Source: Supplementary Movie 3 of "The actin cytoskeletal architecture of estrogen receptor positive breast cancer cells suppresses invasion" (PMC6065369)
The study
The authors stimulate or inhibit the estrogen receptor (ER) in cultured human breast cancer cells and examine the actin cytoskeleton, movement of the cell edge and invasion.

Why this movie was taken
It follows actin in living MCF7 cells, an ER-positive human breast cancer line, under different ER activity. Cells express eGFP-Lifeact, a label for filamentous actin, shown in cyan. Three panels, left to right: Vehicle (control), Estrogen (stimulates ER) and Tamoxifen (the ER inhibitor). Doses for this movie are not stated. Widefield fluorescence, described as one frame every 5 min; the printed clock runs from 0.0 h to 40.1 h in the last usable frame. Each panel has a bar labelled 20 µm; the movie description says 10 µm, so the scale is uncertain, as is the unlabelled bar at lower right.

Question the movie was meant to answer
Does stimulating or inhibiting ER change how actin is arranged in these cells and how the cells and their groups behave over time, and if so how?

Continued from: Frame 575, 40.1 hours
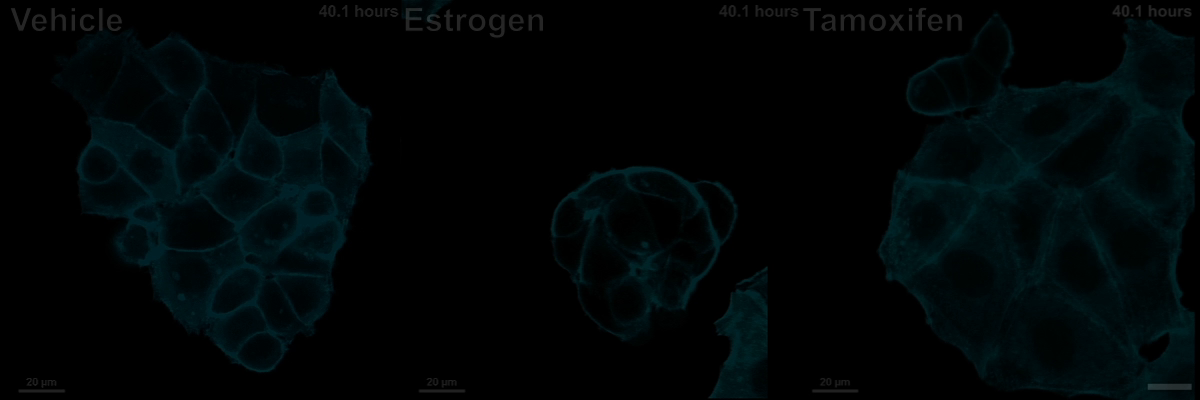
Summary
MCF7 islands balance adhesion and shared cortical tension, which compact them, against edge protrusion, which spreads them. The vehicle island grows from about nine cells to over two dozen in two bouts of probable division (0–7.6 h and from about 26 h). Between them it gathers actin at rosette-like vertices; the second bout breaks up the sheet (about 30–34 h), which rebuilds its contacts by 39.2 h. Some young junctions still open and close at 40 h.

The estrogen group starts loose, partly splits and re-forms (5.7–10.8 h), and rounds under a thick actin rim by about 18–20 h. It then alternates between lobed and domed shapes and only about doubles in area. Cells join it from outside the focal plane, some probably divide, and one side cell spreads and retracts.

The tamoxifen island begins with a smooth actin band, stretches bright arcs between pointed corners at 10.1 h, then flattens into broad sheets that fill the field by about 20 h. Two detached cells each probably divide (about 26 and 32.5 h); their four-cell chain meets the island by 39.6 h.

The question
The movie answers partly. The estrogen group stays compact, with its rim about twice as bright as its interior at both start and end. The tamoxifen island expands about sixfold, even though cut off by the field edge, while its rim-to-interior contrast falls from about 3 to 1. Vehicle lies between them in area gain (about fourfold), but its interior is as bright as its rim from the start, so actin distribution does not follow a simple vehicle-centred scale. The pattern fits ER activity favouring cortical actin and compaction, and its inhibition favouring spreading. A companion reconstruction from the same study shows actin and phosphorylated myosin along the free edge with estrogen, and no such myosin band with another ER inhibitor.

However, there is one main island per condition, and they differed at 0.0 h. Tamoxifen had the strongest rim early on, and a flat, Lifeact-bright cell sits beside the estrogen group. Interior Lifeact may also reflect flattening or expression level. Causation, mechanism and invasion are not tested.

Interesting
First, the main tamoxifen island seems to grow mostly by enlarging its cells: about a dozen are visible at both 5.1 and 39.2 h, while vehicle cells multiply. Tamoxifen slows MCF7 growth and holds many cells in G1 (PMC1976853), so spreading could partly follow arrest. Confidence is moderate, because both detached cells probably divided. Count nuclei with a cell-cycle reporter, and compare spreading after a CDK4/6 inhibitor.

Second, vehicle divisions come in two bouts about a day apart, which suggests shared cell-cycle timing. Rounding lasts about 1.5 h early on but up to about 11 h later, so mitosis may also be delayed. Excitation light is known to prolong mitosis in other human cells (PMC10620154). Clustering and lengthening are clear; their causes are not. Use a histone label, lower light doses and unimaged controls.

Third, actin-rich vertices in vehicle, and one under tamoxifen, condense; in vehicle some briefly open into rings. They could be contractile rosettes or nascent lumens. Confidence is low. Image confocally with ZO-1, an apical marker and myosin, then laser-cut the vertices.

